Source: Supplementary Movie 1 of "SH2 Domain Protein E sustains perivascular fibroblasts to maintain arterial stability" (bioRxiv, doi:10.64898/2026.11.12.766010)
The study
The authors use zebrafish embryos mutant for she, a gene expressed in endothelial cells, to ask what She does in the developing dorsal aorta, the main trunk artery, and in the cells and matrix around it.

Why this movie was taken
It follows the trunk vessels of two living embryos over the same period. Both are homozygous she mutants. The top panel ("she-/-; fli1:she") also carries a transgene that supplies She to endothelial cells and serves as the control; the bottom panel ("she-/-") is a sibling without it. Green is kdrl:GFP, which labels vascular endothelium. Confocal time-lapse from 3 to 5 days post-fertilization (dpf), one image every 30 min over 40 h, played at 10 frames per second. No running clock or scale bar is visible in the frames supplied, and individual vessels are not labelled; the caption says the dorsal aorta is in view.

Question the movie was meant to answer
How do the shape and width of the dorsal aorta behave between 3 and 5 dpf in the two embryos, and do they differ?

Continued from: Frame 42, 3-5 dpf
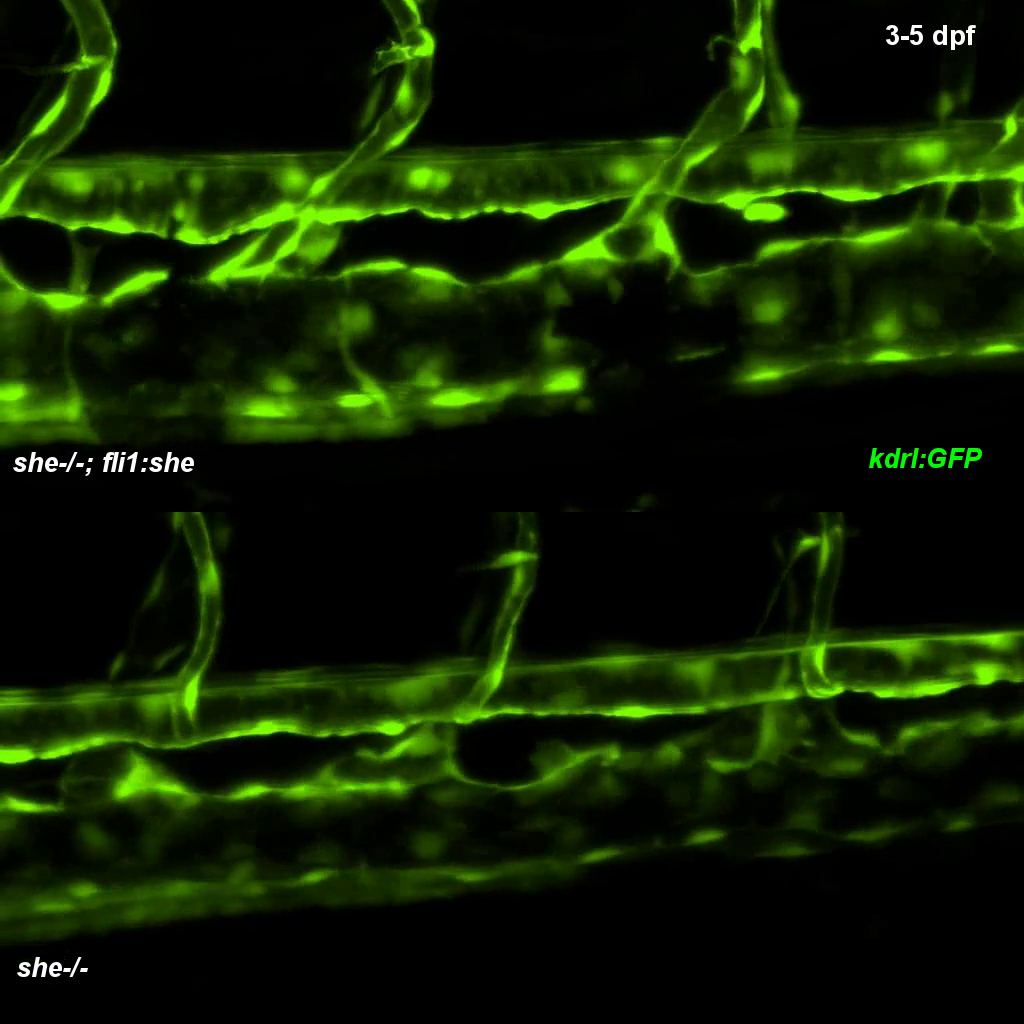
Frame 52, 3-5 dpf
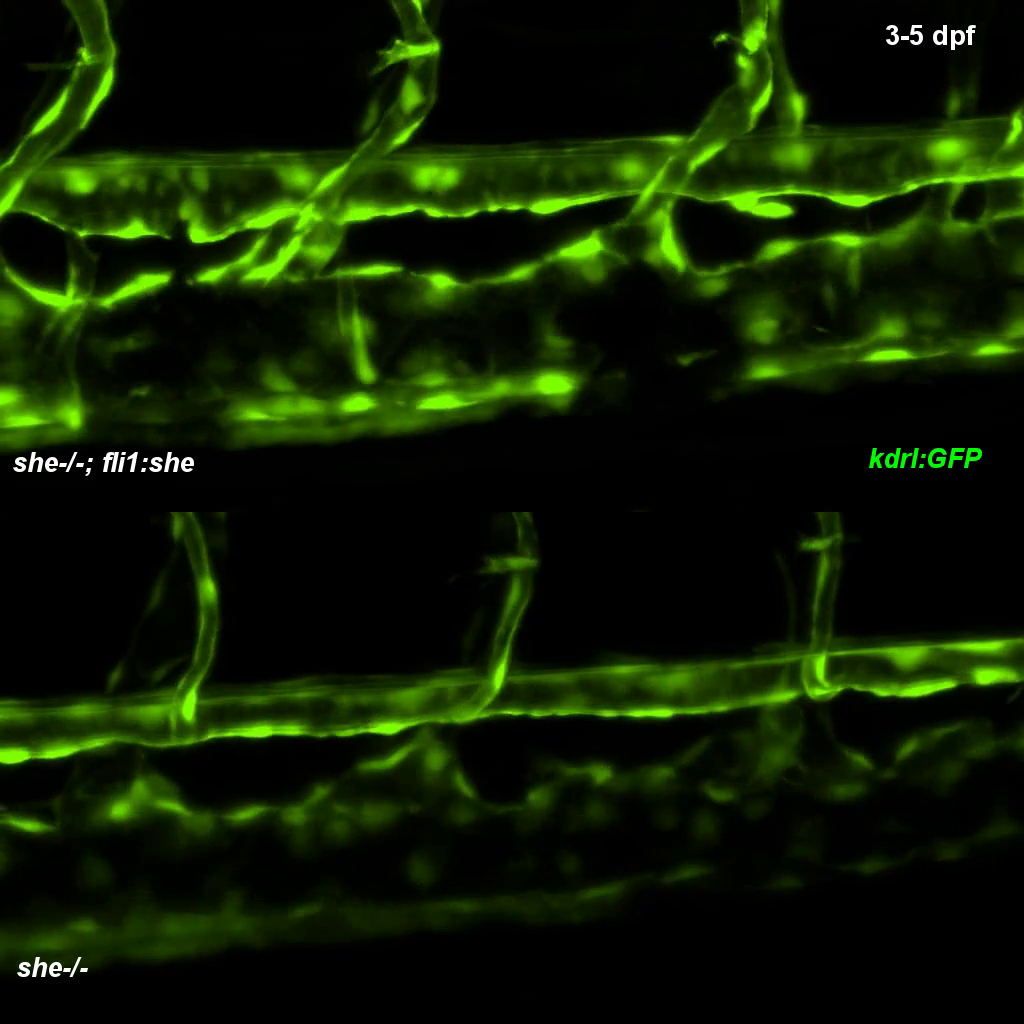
The mutant's aorta now narrows clearly while the rescued one does not. Over about five hours the mutant loses roughly another sixth of its width, falling to about two-thirds of its starting calibre, with the floor drawing toward the roof; the rescued aorta stays level. This is the first real separation of the embryos. It runs opposite to dilation, so the mutant wall is not yielding to pressure. The whole mutant trunk also drops once early on, with no change in aortic width, so that step is repositioning.

Beneath the mutant's artery, the intervening space opens. The triangular cell and the former shelf-like process are drawn into peaks on the vein, probably as contacts with the aorta stretch or loosen. The farthest intersegmental vessel's long process withdraws, leaving a short horizontal spike, so it looks exploratory rather than a new vessel.

In the rescued embryo, the oval floor cell is joined to the floor bump again within the first half-hour, separates and then elongates against it, so release is not settled. The strand across the vein thickens and its lower end lets go of the venous floor, leaving a free, finger-like process. The dark centre between the venous connection's feet persists.

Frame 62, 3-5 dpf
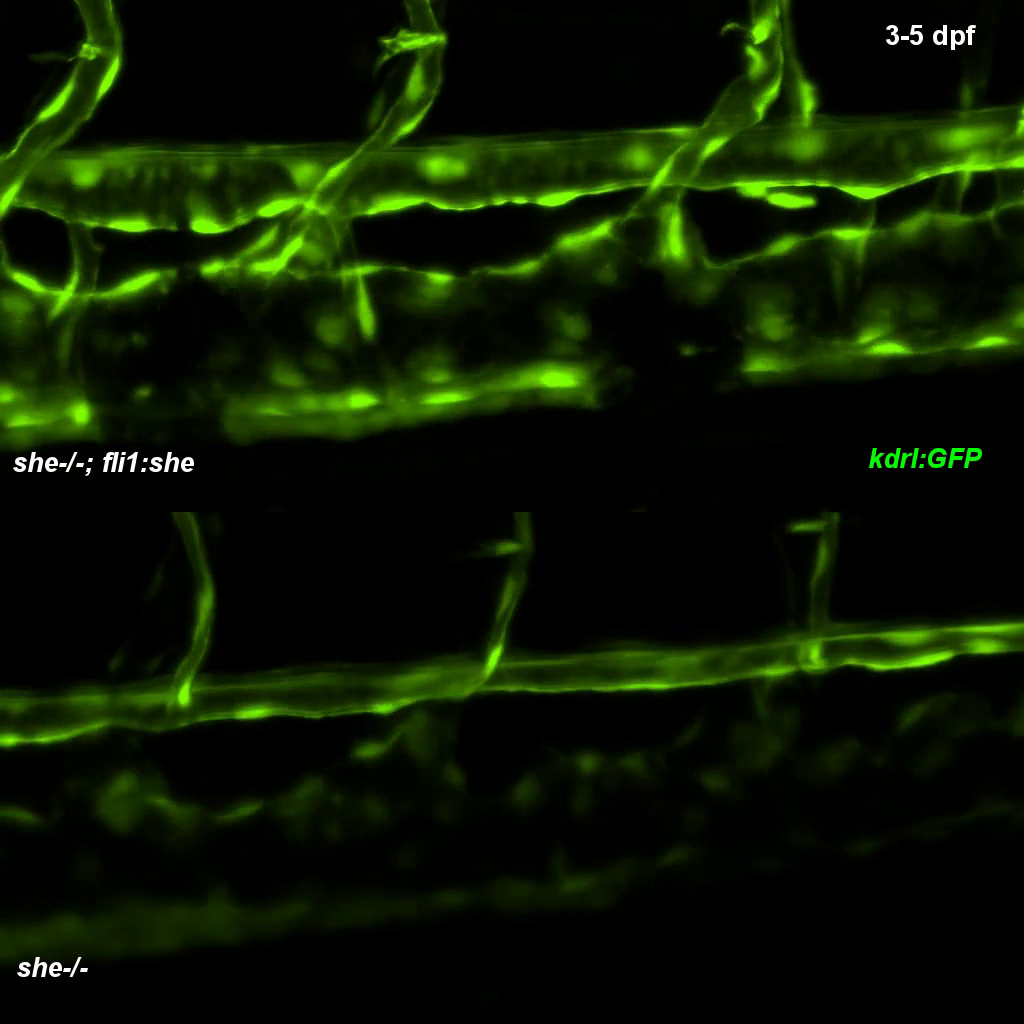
The unrescued mutant's aorta keeps collapsing inward: its floor rises more than its roof along its length, and it is now little more than half its starting width, while the rescued aorta rises almost as a unit and stays wide. In earlier work on she mutants, circulation slows or stops from 4 dpf and the narrowed aorta was judged likely secondary to that [PMC10798624]; falling flow and pressure are therefore a good candidate here, alongside endothelial contraction or shape change, but blood is not visible. The mutant's vein and intervening cells blur and fade progressively, so their fading cannot be read as endothelial loss. The aortic roof and floor stay sharp, which makes focus drift alone an unlikely cause of the narrowing.

In the rescued embryo, the oval floor cell stretches into a long, thin body, then shortens to an oval with a clearer gap beneath the intact floor; its neighbour, the bump, stays on the wall. That suits a blood progenitor detaching after testing its contacts, though a remaining tether cannot be excluded. Elsewhere, the finger-like process inside the vein shortens into a club. Nearby, a thin strand now bridges the gap from the vein to the aortic floor, probably endothelial exploration.

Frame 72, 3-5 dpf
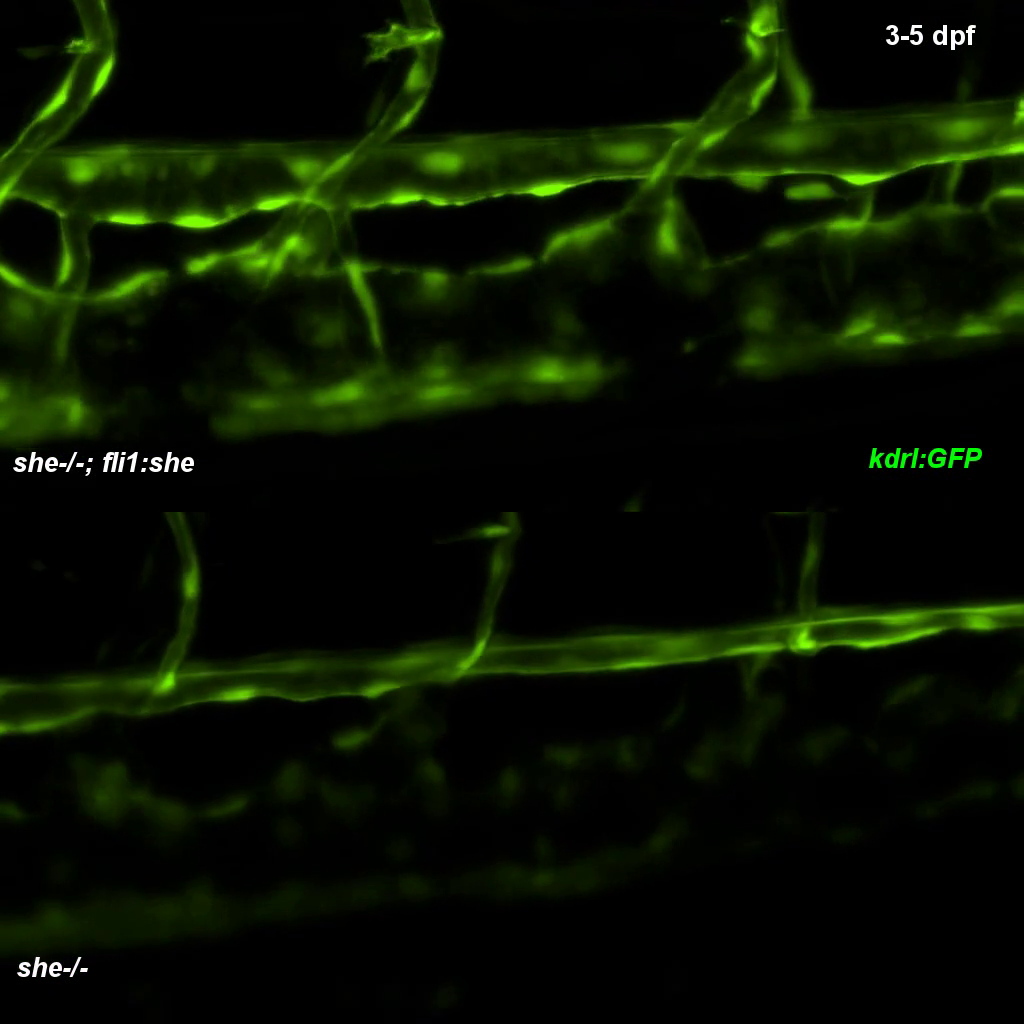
The mutant's aorta completes its narrowing early in this interval and then levels off at about half its starting width. It is slimmest toward the far intersegmental vessel, at about two-fifths, but a thin gap still separates roof and floor there, so the lumen may be compressed rather than closed. The rescued aorta loses only a few percent. The deeper vessels dim in both embryos, so focus or tilt may contribute a little, and whether She loss causes the difference is untested by one pair.

In the rescued embryo, the oval cell lengthens, rounds up compactly, then lengthens again and extends a thin tail along the aorta toward a nearby strand, below an unbroken wall. Such repeated shape change supports a detached, crawling cell, probably a blood progenitor. The neighbouring bump hangs more roundly from the floor.

The club-like process across the vein reverses its earlier shortening and lengthens into a thin spindle reaching the venous floor. This is probably endothelial exploration, perhaps making a pillar. A horizontal spike on the middle intersegmental vessel frays into fine branches, showing continued protrusive activity.

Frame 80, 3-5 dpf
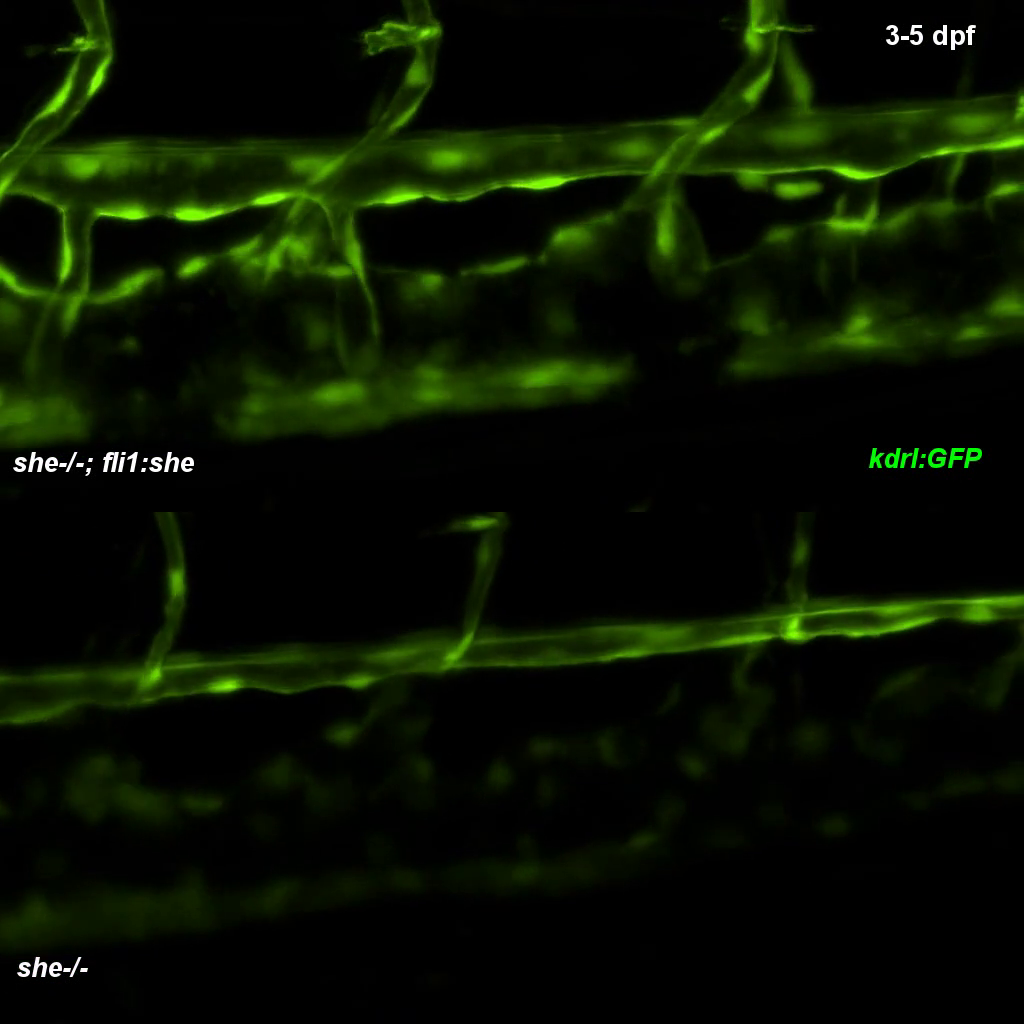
Both aortas now hold the calibre they had reached. Roof and floor rise almost together in each embryo, so the difference persists without growing: the unrescued mutant's aorta stays at about half its starting width and the rescued one at roughly four-fifths or more. The mutant shows no ballooning and no recovery. Its deep vein remains faint, but both aortic walls stay distinct, so the narrow tube is real in this plane of view.

The rescued embryo's venous connections are the active part. The spindle crossing the vein shifts its bright body upward into the space between the vessels, while a fainter second strand appears beside it and meets its tip in a U. It now looks more like the foot of a connection enclosing a pocket than the lone pillar I suggested. A foot farther along gains a sharper, sac-like outline, and the nearest foot divides into two strands. These endothelial cells are probably opening lumen or reshaping junctions with the vein.

The presumed blood progenitor draws in its tail and goes on lengthening and shortening without travelling far. It stays separate from an intact aortic floor, beside the second rounded cell that still hangs from it.

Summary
The aorta is an endothelial tube that must hold its calibre while its wall matures. Near 3 dpf both embryos have open aortas of equal width. Over roughly the first 16 hours both slim together, by about 15-25%, while endothelium below them makes and loses loops, columns and pockets. Then they part. The rescued aorta nearly stops narrowing; the mutant's keeps going, fastest from about 20 to 33 hours, and levels off at about half its starting width for the last several hours. Because the two embryos differ in transgenic She, endothelial She probably helps keep the aorta open. How is not shown: in earlier work she mutants have a slightly wide aorta at 1-2 dpf, lose circulation from 4 dpf and then show aortic collapse, judged likely secondary to failing flow [PMC10798624]. Meanwhile a cell from the rescued aorta's floor rounds up and separates, and strands form, release and reform across its vein. Times come from the stated 30-minute spacing.

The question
Both aortas begin equally wide, and they differ strongly by the end. The mutant's falls to about half its starting width along most of the trunk, and to about two-fifths toward the far intersegmental vessel, without closing visibly; the rescued aorta keeps roughly four-fifths to nine-tenths. The difference becomes clear only in the second half, and it does not grow in the final hours. The mutant never balloons here. Its vein and intersegmental vessels fade late, but the aortic roof and floor stay distinct, so focus drift is unlikely to explain the narrowing; the single sudden drop of the mutant trunk near mid-movie changes no widths and is repositioning. The movie therefore answers how shape and width behave in this pair. One embryo per genotype cannot establish cause, and flow was not recorded.

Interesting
First, an aortic floor cell in the rescued embryo hangs as a lobe, reconnects at least once and ends as a separate, shape-changing oval beneath a continuous floor, beside a second rounded cell still attached. It is probably a blood progenitor emerging, though late, as this process culminates near 48 hours [PMC6105311]; confidence is moderate. Imaging runx1 or cmyb reporters and tracing the photoconverted cell would test this.

Second, intersegmental vessels in both embryos carry horizontal spikes at similar dorsoventral levels, and some extend and withdraw long processes. A shared cue near the horizontal myoseptum could direct endothelial protrusions; lymphatic cells leave that level along arterial intersegmental vessels, with Cxcl12 supplied by arterial and mural cells [PMC9042226]. The pattern is fairly clear, its cause a guess. Lymphatic and mural markers, or removing Cxcl12, would help.

Third, a strand crosses the rescued vein from about 17 hours, lets go of the venous floor, shortens to a club, reaches the floor again and finally doubles into a U. It could be a pillar or part of a remodelling venous connection; confidence is low. Full z-stacks, injected tracer and junction reporters would distinguish these, and more siblings would show whether She matters.

